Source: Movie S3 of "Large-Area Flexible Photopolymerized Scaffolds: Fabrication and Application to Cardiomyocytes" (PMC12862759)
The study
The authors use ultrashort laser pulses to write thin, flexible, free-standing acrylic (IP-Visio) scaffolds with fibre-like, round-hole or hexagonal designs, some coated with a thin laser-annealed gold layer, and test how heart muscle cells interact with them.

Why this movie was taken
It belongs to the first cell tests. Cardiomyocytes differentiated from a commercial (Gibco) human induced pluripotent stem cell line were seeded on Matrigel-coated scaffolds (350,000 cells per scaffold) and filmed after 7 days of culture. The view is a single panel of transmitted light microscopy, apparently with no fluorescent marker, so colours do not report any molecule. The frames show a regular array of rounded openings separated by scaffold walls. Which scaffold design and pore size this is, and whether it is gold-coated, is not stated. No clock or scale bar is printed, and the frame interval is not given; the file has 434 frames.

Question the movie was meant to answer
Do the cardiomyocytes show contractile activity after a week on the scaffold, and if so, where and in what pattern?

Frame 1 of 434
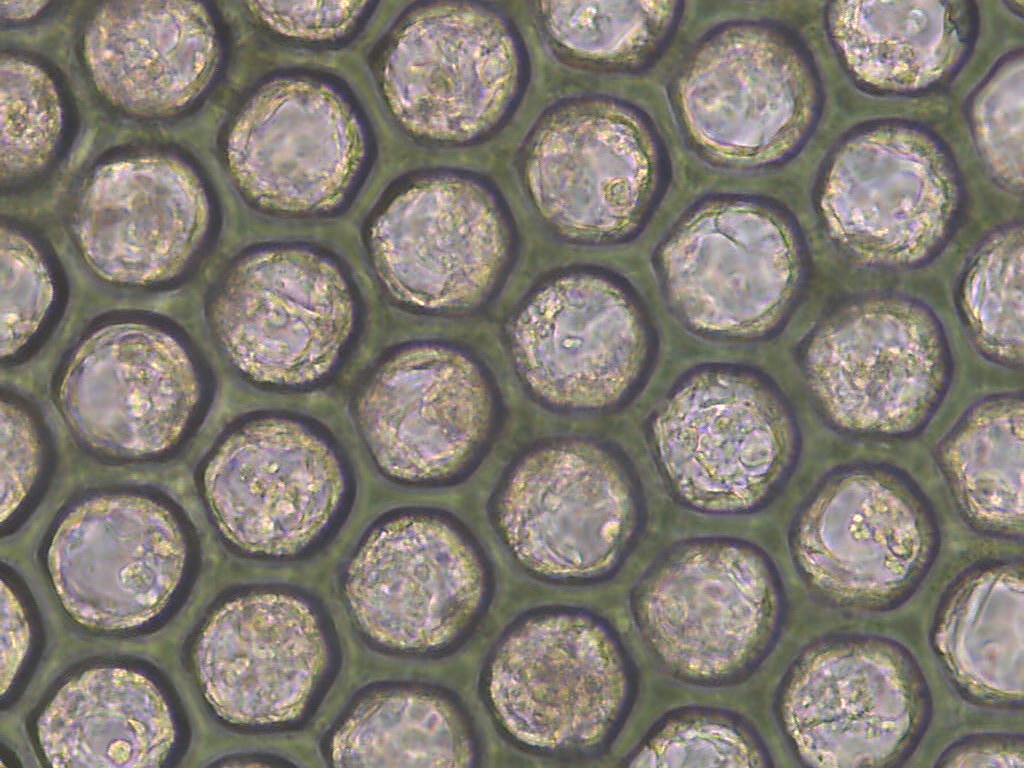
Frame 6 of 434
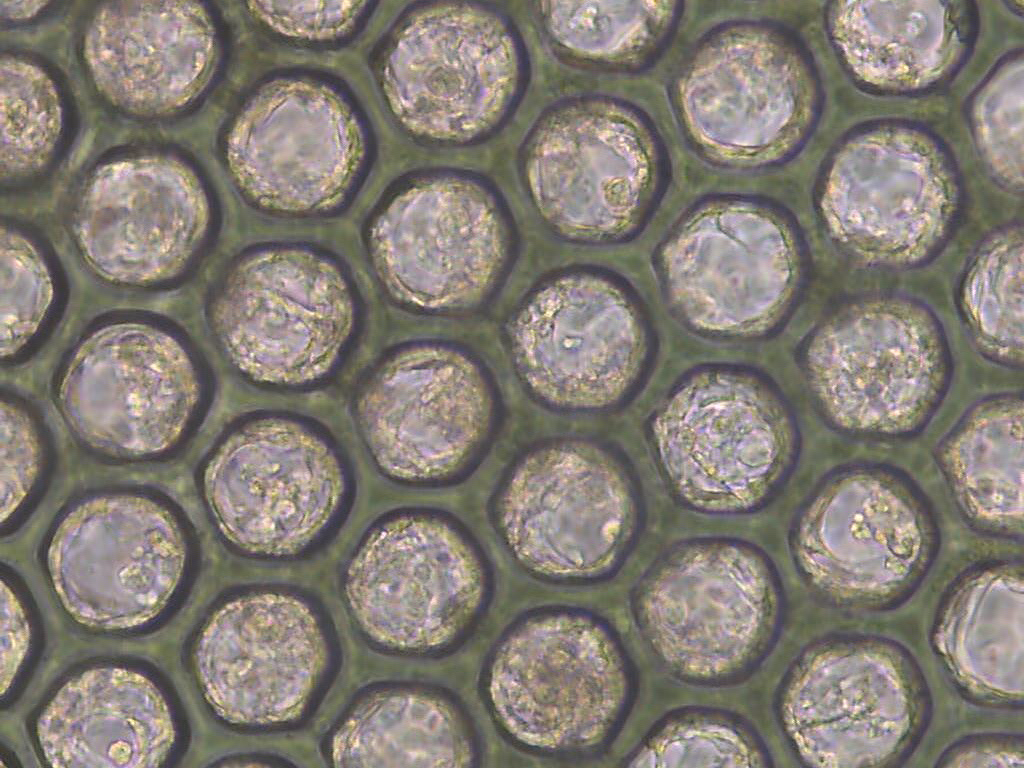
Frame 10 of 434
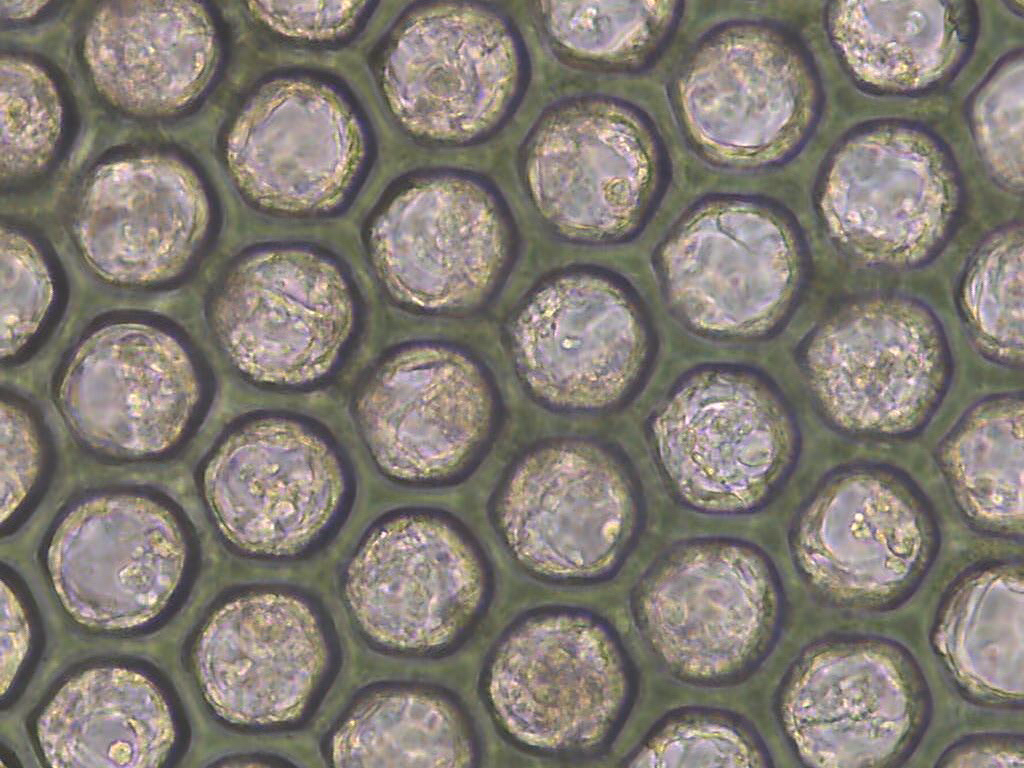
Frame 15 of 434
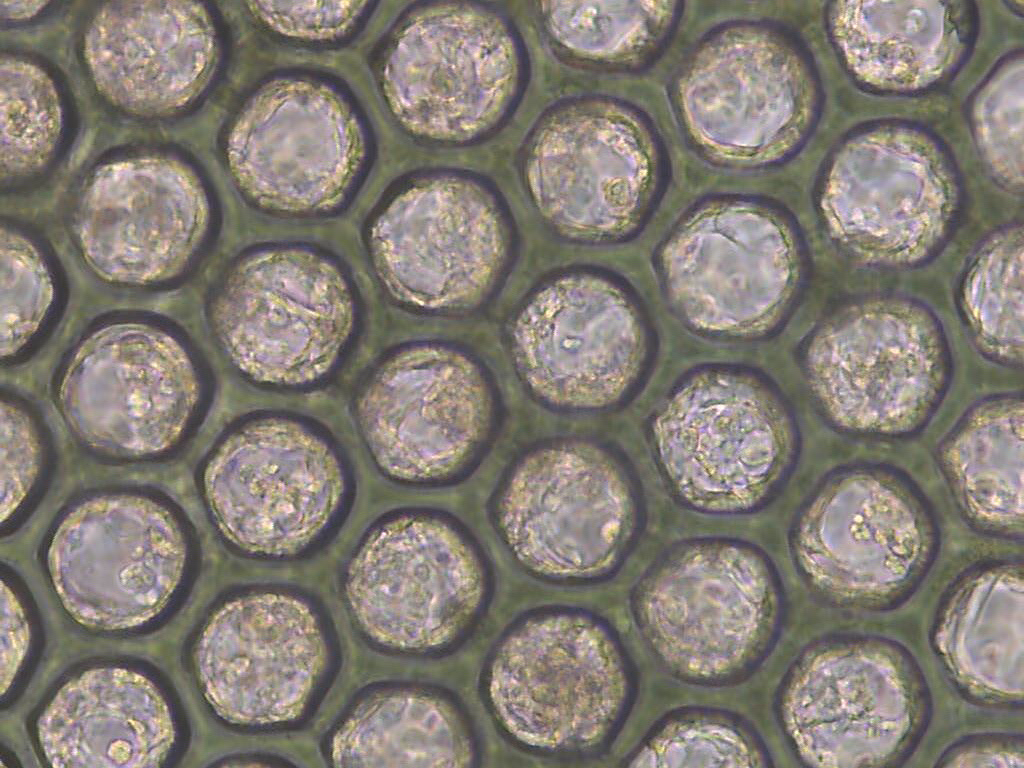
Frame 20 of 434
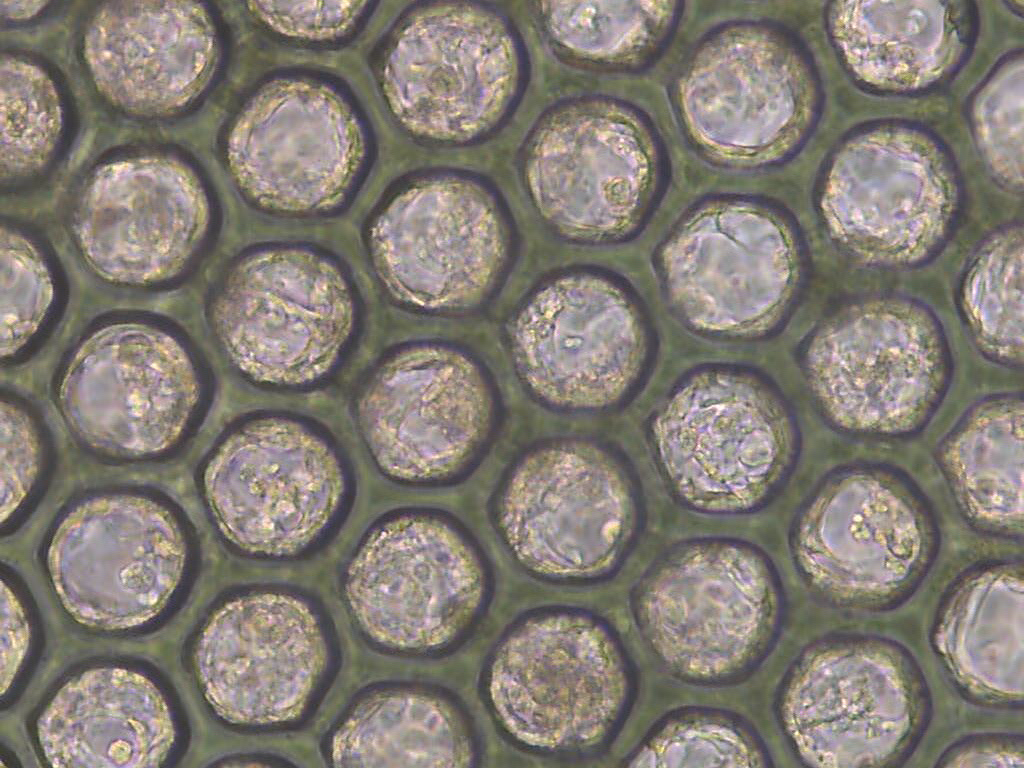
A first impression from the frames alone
The separate pockets may be windows onto a continuous beating sheet above or below the scaffold. All measurable pores follow the same irregular beats while the walls barely move. This is unsurprising if the cells form one electrically connected layer lying across the scaffold and only the pores let it be seen clearly. Cells seeded over open pores could settle over, through or under the film. Faint texture over some walls that changes with the beat, described in the summary, fits this. Granular material hugging the sidewalls and mostly inward motion in each pore fit wall-anchored pockets better, so the two arrangements may coexist. The choice matters: one is a test of scaffold-anchored microtissues, the other of a sheet merely sharing space with a scaffold.

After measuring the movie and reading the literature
Beating heart cells fill pores, may bridge walls
Heart cells in separate scaffold holes beat together while in 20 of 22 holes the tissue pulls toward the hole's own centre, and 3D images of sister samples in the same paper show muscle lining each hole plus a thin web over the walls, which may be how the holes in this movie are linked, although that was not seen here.

No test of depth or coupling could be run on S3 itself, so the sheet-or-pockets question is answered here only by motion and by sister samples.

The observation holds. All 37 large pore regions respond on every analysed beat (814 of 814 pore-beats), with uneven intervals of 15-24 frames. Wall edges shift by a median 0.09 px, against 0.74 px displacement in pores. Faint moving texture on walls is above noise and stays level beyond 16 px from a pore; all 11 measured patches follow the pores, though even quiet ones do, so some optical or codec leakage remains possible.

The sheet reading is only partly supported. In 20 of 22 full pores tissue converges on that pore's own centre (median 0.34 px; 0.004 px for a uniform-shift control). Across 49 neighbouring pairs, facing edges show no shared displacement (r 0.03 and -0.22). The same test applied to nine simulated passive sheets gave axial r 0.40-0.92, so it could have seen continuity. A sheet pinned at each wall and contracting within each pore is not excluded.

Sister samples show a third arrangement. Fitted pores in the uncoated and coated z-stacks have titin over 131 of 147 and 149 of 152 wall midpoints, on one face only; a few frames deeper the walls are dark and rings line the pores. Striations cross walls and join the rings while openings stay clear. In the live coated panel this web contracts, although motion in its holes barely follows it (r 0.19). So, in those samples, muscle both lines pores and nets over walls.

Carrying this to S3 is inference, about 65%. S3 used another line at day 7, and the paper's stained image of that line on Hex 50 coated shows dark walls in the plane printed. Cells on the dish remain a live rival, since scaffolds were held flat on the well. That a web carries the rhythm is untested.

The paper says of S3 only that contraction persisted, but reports synchrony, pore infiltration, interaction between cells in pores and alignment between neighbouring pores, and prints the wall web in Fig. 4. It is the nearest known result. Layers meeting through micropored membranes are an established preparation. What is left as new is a displacement map of one field. Verdict: sound observation, explanation essentially displayed in the source paper, low novelty. A live z-stack of S3's sample, or cutting one wall bridge, would settle it.

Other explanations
(1) Continuous sheet over pores and walls, seen through windows (about 10%). For: 37/37 shared rhythm. Against: 20/22 self-centred pores; passive-sheet simulations give axial r 0.40-0.92 versus 0.03; sister z-stacks leave pores open in the bridging plane. Not excluded: an actively contracting sheet pinned at every wall would also converge pore by pore; I did not simulate that.
(2) Cells on the dish below supply coupling (about 15%). For: scaffolds were held flat on the well bottom; sparse cells lie below the scaffold in S8; Fig. 2c walls are dark. Against: only sparse cells there in S7/S8, though those were mounted differently.
(3) Isolated pockets coupled mechanically through the scaffold (about 5%). For: edges move 0.09 px. Against: very small motion; webs in sister samples.
(4) Wall signal wholly codec bleed or scattered light, no tissue over S3's walls (about 15% for this signal; overlaps 2 and 3). For: block pattern in the variance map; refraction from moving pores is possible; quiet spots still follow pores at r 0.72-0.83. Against: no decay beyond 16 px, patchiness, rigid shift zero.
Synchrony alone separates none of these.

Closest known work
Nearest: PMC12862759 (source, opened): same scaffolds, synchrony, pore linings and wall web printed; different cell line for those images and no pore-by-pore motion map. Left as new: only that map for S3. PMC10920281 (opened, passages): cardiomyocytes on both faces of a membrane with 8 µm pores, built to study coupling through pores; much smaller pores, rat cells, calcium imaging. PMC8706296 (opened, passages): hiPSC cardiomyocytes in gel filling an auxetic printed mesh, with minimal synchronous beating in clusters; gel-filled, opposite outcome. PMC10295015 (search result only): suspended nanofibre scaffold, synchronous hiPSC-CM contraction, no walled pores. PMC12617023 (search result only): cardiomyocyte-infiltrated printed patch.

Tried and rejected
Measurements against or neutral: 2 of 22 pores do not converge and 17 of 49 facing pairs share a direction. The uniform-shift control gives 18/22 positive signs, so counting signs alone was dropped for magnitude. Static wall texture does not predict wall motion, r -0.02, so moving wall signal is not tied to visible wall texture. Fig. 2c shows dark walls. In S4's coated panel hole motion barely follows the web, r 0.19, so that sample does not show pores and web beating together. 16 of 147 and 3 of 152 wall midpoints lack web. A first wall-bridge count gave 1 of 54 and 2 of 6; its wall mask took in open lumens, found only 9 pores in S8 and set too high a threshold, so it was replaced by ring-fitted pores (60 and 62 found, checked by eye). The wall/pore ratios in a check share that mask flaw and are not relied on. Activation wave: half-rise times repeat (r 0.97, sd about 0.24 frame) but neighbours differ almost as much (0.24) as distant pores (0.30); under one frame, no conclusion. A region at (1003,123) looked silent but is weak and reproducible (r 0.94).

